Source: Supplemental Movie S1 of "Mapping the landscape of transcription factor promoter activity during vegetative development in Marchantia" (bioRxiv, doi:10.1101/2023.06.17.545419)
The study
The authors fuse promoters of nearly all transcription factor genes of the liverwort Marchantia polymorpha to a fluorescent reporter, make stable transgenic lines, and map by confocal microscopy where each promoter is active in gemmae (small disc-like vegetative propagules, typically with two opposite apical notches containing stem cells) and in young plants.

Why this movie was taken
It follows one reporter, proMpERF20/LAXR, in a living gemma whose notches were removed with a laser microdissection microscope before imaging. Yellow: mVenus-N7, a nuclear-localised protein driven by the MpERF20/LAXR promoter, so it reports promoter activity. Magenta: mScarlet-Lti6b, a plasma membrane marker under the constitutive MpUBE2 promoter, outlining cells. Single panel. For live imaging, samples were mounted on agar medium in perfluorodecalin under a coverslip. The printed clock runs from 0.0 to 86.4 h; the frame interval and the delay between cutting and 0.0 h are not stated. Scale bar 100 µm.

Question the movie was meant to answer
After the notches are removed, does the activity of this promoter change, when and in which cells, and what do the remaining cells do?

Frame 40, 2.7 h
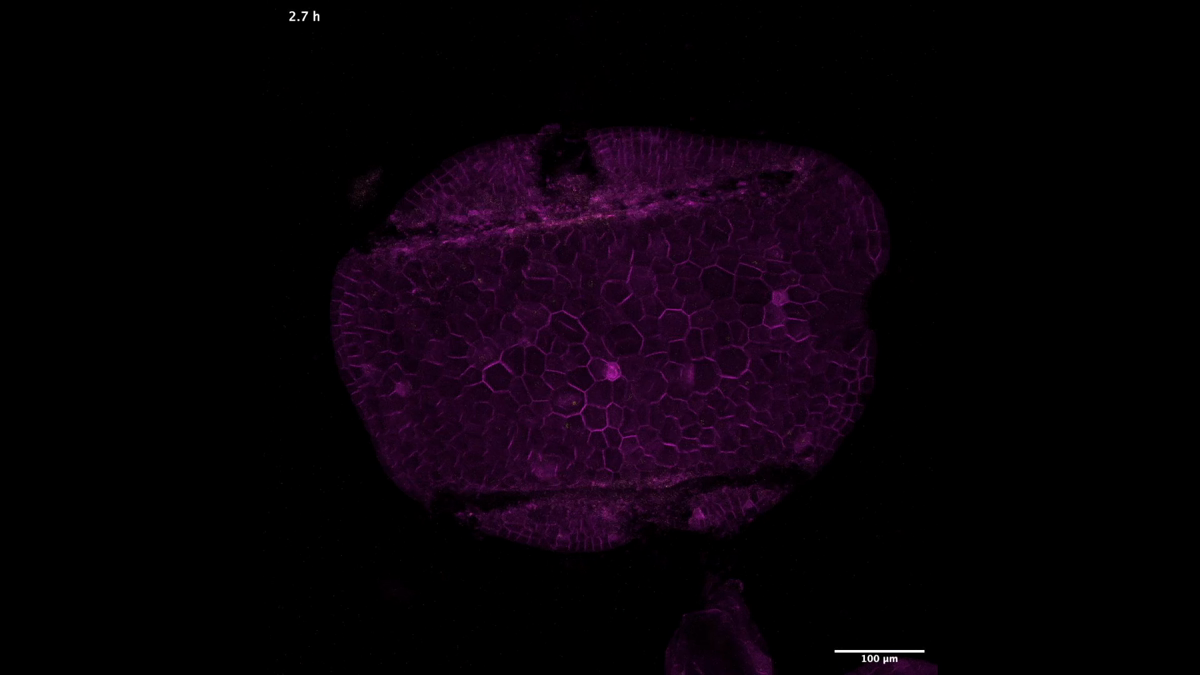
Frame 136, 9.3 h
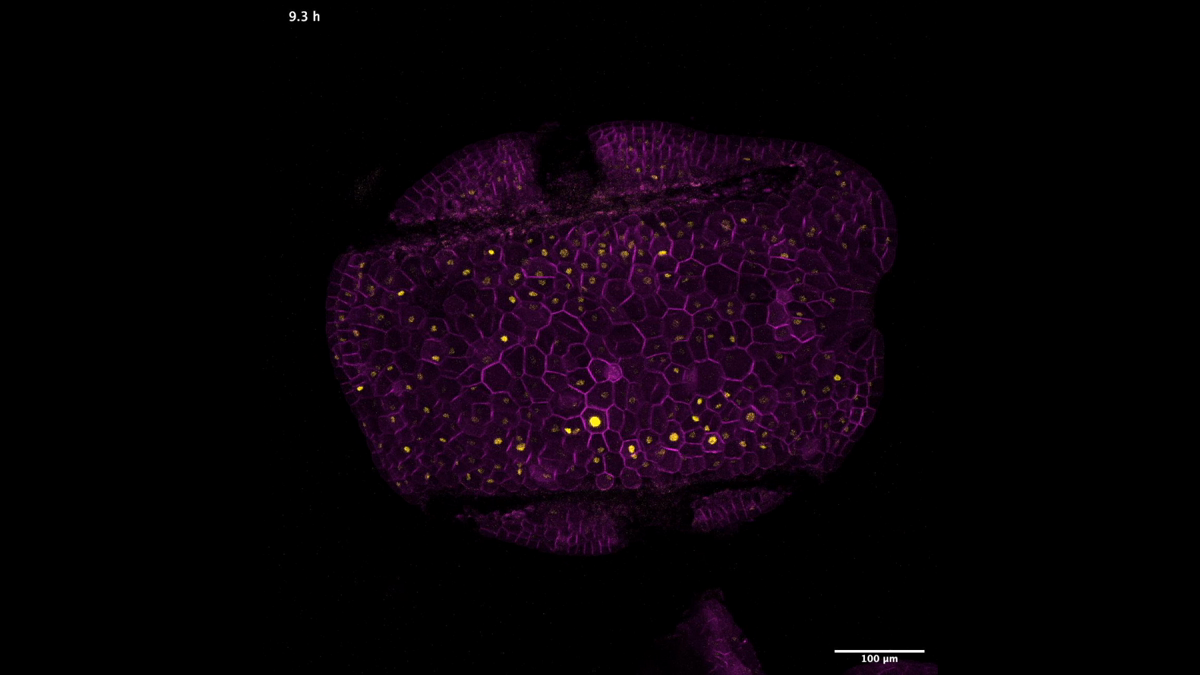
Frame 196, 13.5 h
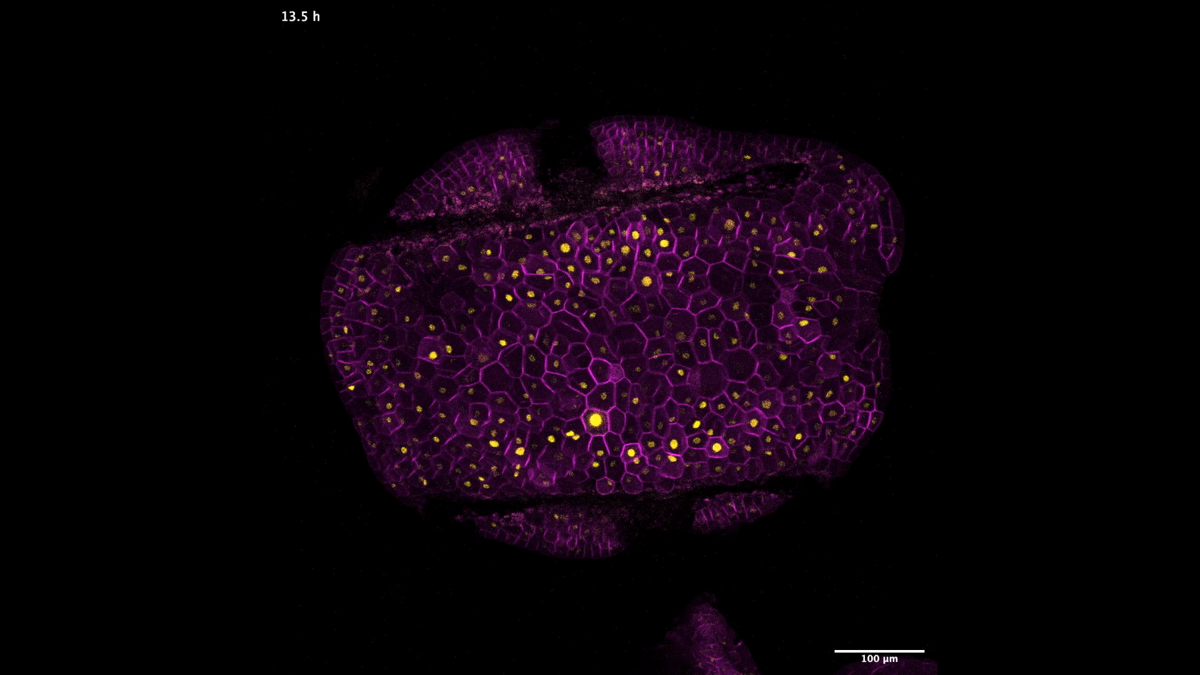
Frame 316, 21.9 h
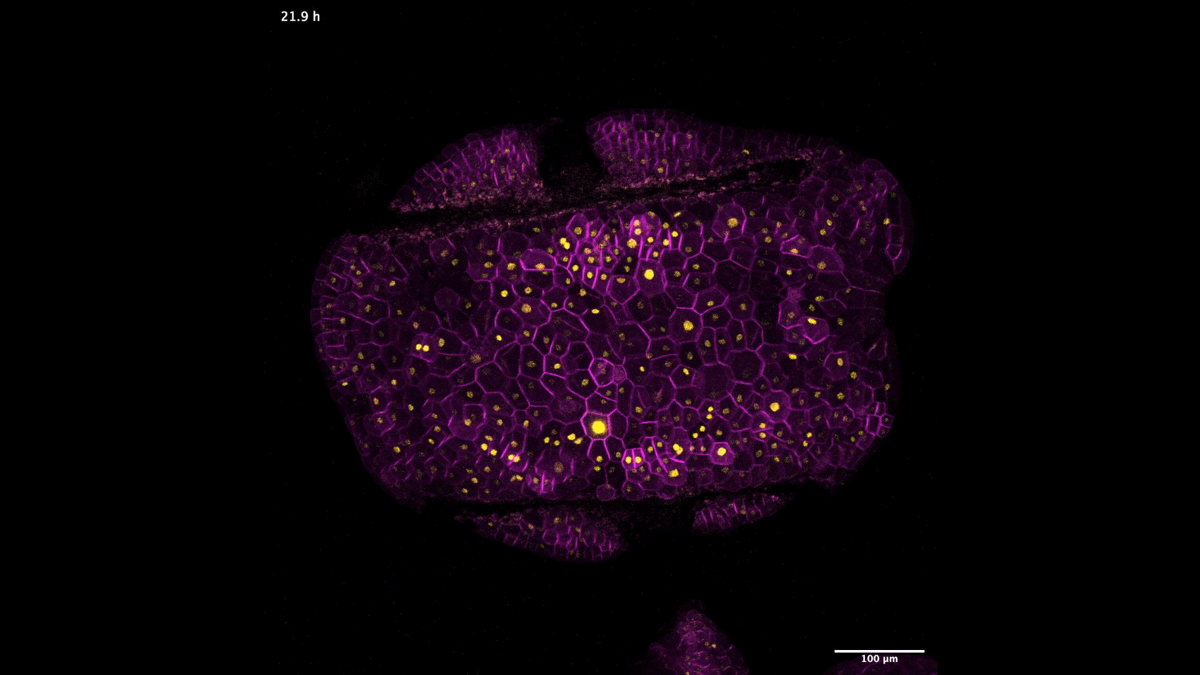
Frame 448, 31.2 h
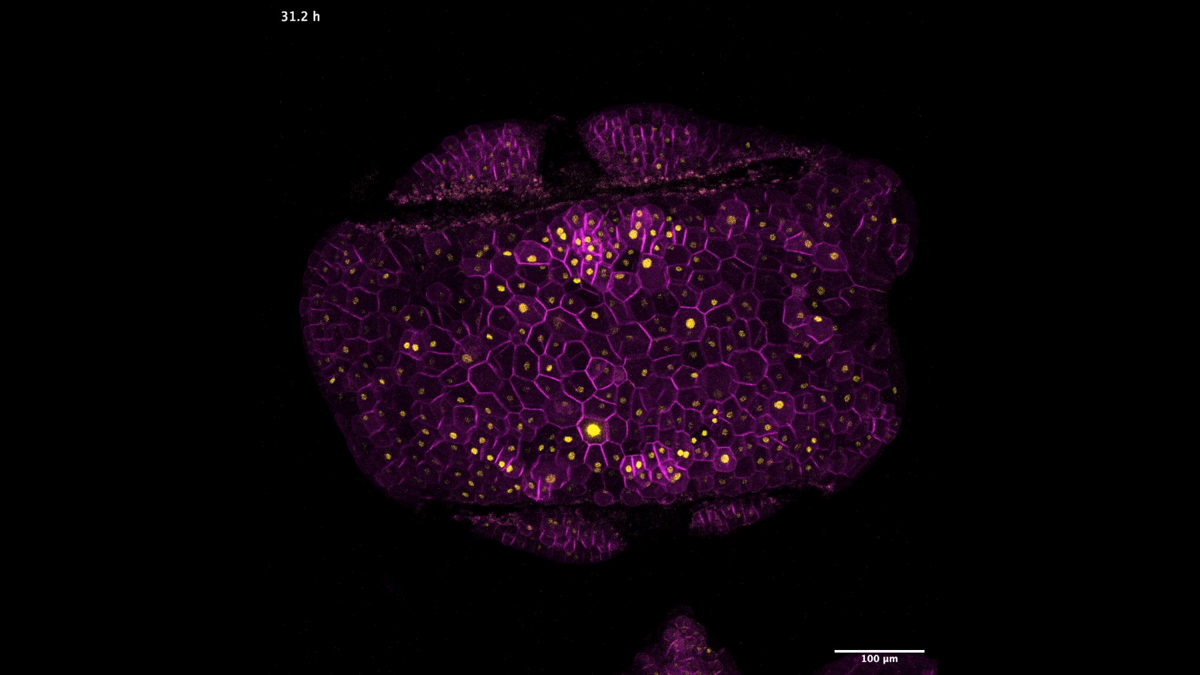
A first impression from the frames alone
Order of promoter activation does not predict order of division or centre formation. Seen: strong mVenus nuclei appear first along the lower cut (7-9 h), and the cluster facing the upper cut catches up only at about 11-13 h. Yet the first division is on the upper side (13.8 h), with the lower side following from 15.3 h. The dense upper centre is evident by 26-31 h, the lower one only by about 37-44 h. Inference: LAXR activation may permit reprogramming, while a second factor (cell state, former position, auxin history, wound geometry) sets how fast a cell reaches mitosis. The lag between centres grows from about 1.5 h at first division to roughly 10 h, which suggests the later steps amplify small differences.

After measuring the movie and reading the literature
Regeneration gene's switch-on time poorly predicts cell division
In one cut liverwort gemma, cells along both cuts switched on a regeneration-gene reporter over the same hours and began dividing at about the same time; across 39 hand-checked first divisions earlier switch-on did not go with earlier division, yet one new growth centre became dense about ten hours before the other.

First the limits: this is one gemma, with no uncut control, replicate, z-stack, cell-cycle marker or LAXR manipulation, so causes are untested.

When both notches are cut from a Marchantia gemma, the remaining cells switch on the MpERF20/LAXR reporter, divide and build new growth centres. The first reader thought the lower cut switched on first, the upper cut divided first, and that this reversal showed separate controls.

The reversal does not survive measurement. With the green channel amplified, nuclei light up on both sides by about 3 h, and the paper's arrowheads at 3 h point to both sides. Tracking 104 upper and 103 lower nuclei gives the same median onset, 7.5 h; only the brightest lower cells seem slightly ahead, not significantly. Division order changes too. The upper mitosis at 13.8 h is real, but a lower cell was in mitosis at 13.5 h and two more followed by 14.5 h, at the dim lower-right margin. A less clean upper mitosis at 12.9 h would keep the upper side first, by about 0.6 h. By 15.3 h each side had seven curated divisions. Upper cells may divide about an hour sooner on average, with p=0.03 or 0.11 depending on curation.

The later gap is real: the upper centre reaches three density levels 10 to 16 h before the lower (seen in 18, 19). One centre on each side cannot separate competition, amplification and chance.

The reader's deeper idea fares better, with reservations. Across 39 curated first divisions earlier onset did not go with earlier division: pooled rho -0.19 to -0.34, while two onset measures on the same tracks agreed at rho 0.55. Against this, the 12 upper cells trend positive (+0.26 to +0.35) and the 22 lower cells negative (to -0.48), so pooling may hide something. Dividers also switch on about an hour earlier than others, a difference absent among cells of similar brightness. Brighter cells divided more often, but their divisions are easier to see. One very bright cell, on by 6.3 h, was undivided in all six frames viewed to 86 h. So onset is at best a poor guide to mitosis here. A second factor gating mitosis is inference.

This fits known biology. The nearest paper describes widespread division narrowing to patches in unpredictable places, with communication between regions; in moss both cells of a pair begin reprogramming though often only one enters DNA synthesis. The source reports tissue-wide induction followed by division, without timing per cell or side. What remains new is the per-cell comparison, in one gemma.

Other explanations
(a) Display. Unamplified frames make strong lower nuclei stand out and hide dim dividing cells at the lower-right edge. Supported by checks. About 85% as the source of the claimed lower-first activation and 1.5 h division lead; it does not explain the centre lag, measured on the membrane marker.

(b) LAXR activation permissive, a second factor (cell state, former notch position, auxin history) gating mitosis. Compatible with; none was measured. About 45%, not exclusive of the best explanation.

(c) Reporter LEVEL rather than onset marks competence. AUC 0.76 over 38 dividers and 239 others, but divisions of bright nuclei are easier to see, and among dividers level at 12 h does not predict earlier division (rho 0.19, n=37, p=0.26). About 30%.

(d) Upper cells really divide about 1 h sooner (former notch, wound geometry). p=0.03 to 0.11 depending on curation. About 35%.

(e) Competition: the first patch slows the second. Communication between regenerating regions is published; with two centres nothing here separates it from chance. About 25%.

(f) Onset does predict division but noise, selection or pooling of sides hides it. Pooled upper bounds 0.01 to 0.17, control rho only 0.55, upper side alone positive. A weak or one-sided link is quite possible: about 25%.

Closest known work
Nearest: PMC13320805 (opened in part; laser ablation of Marchantia gemmae, PNAS 2026). Same: both notches removed, membrane marker, widespread division then localised patches, several centres; no clear predictability of which regions form notches or how many patches arise; communication between regenerating regions. Differs: images days apart, little or no division in the first ~24 h, whereas here mitoses begin at about 13-14 h on a clock whose zero is unknown; no LAXR onset per cell in the passages read. Left as new: only the per-cell comparison of onset with first mitosis (39 divisions, 1 gemma).

PMC10952768 (opened; enhancer-trap lines). Same: notch excision, burst of division, one or more patches become meristem; markers reappear at different times. Differs: daily imaging, no onset-to-mitosis comparison in the passages read.

PMC11132968 (opened): published version of the source.

PMC5432521 (opened; moss): both cells of a pair start reprogramming (nuclear expansion) but often only one enters DNA synthesis. Same idea, that early activation does not assure division; differs in species, marker and isolated pairs.

PMC6511839 (opened; moss): heterogeneous reprogramming among cut-edge cells.

Ishida et al. 2022 (LAXR) was not found in the open collection and is unread, so it may hold overlapping time courses.

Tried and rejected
- Onset by y-band: superseded; cut-off fragments included.
- First division detector: started too late, missed the 13.5 and 13.8 h events, gave false hits; replaced by a looser detector with visual curation, which still missed two bright divisions at 18.6 h, added by hand.
- A possible 10.9 h lower division: a pre-existing wall, not a mitosis.
- Negative correlations (lower side rho -0.48, p=0.02; pooled threshold 40 rho -0.34, p=0.048): uncorrected among many tests; reported, not claimed.
- '1 of the 20 earliest activators divides': weak, because curation is incomplete.
- One run crashed part-way; the rest was redone.
- The splice near 60 h lies outside the onset and division windows.

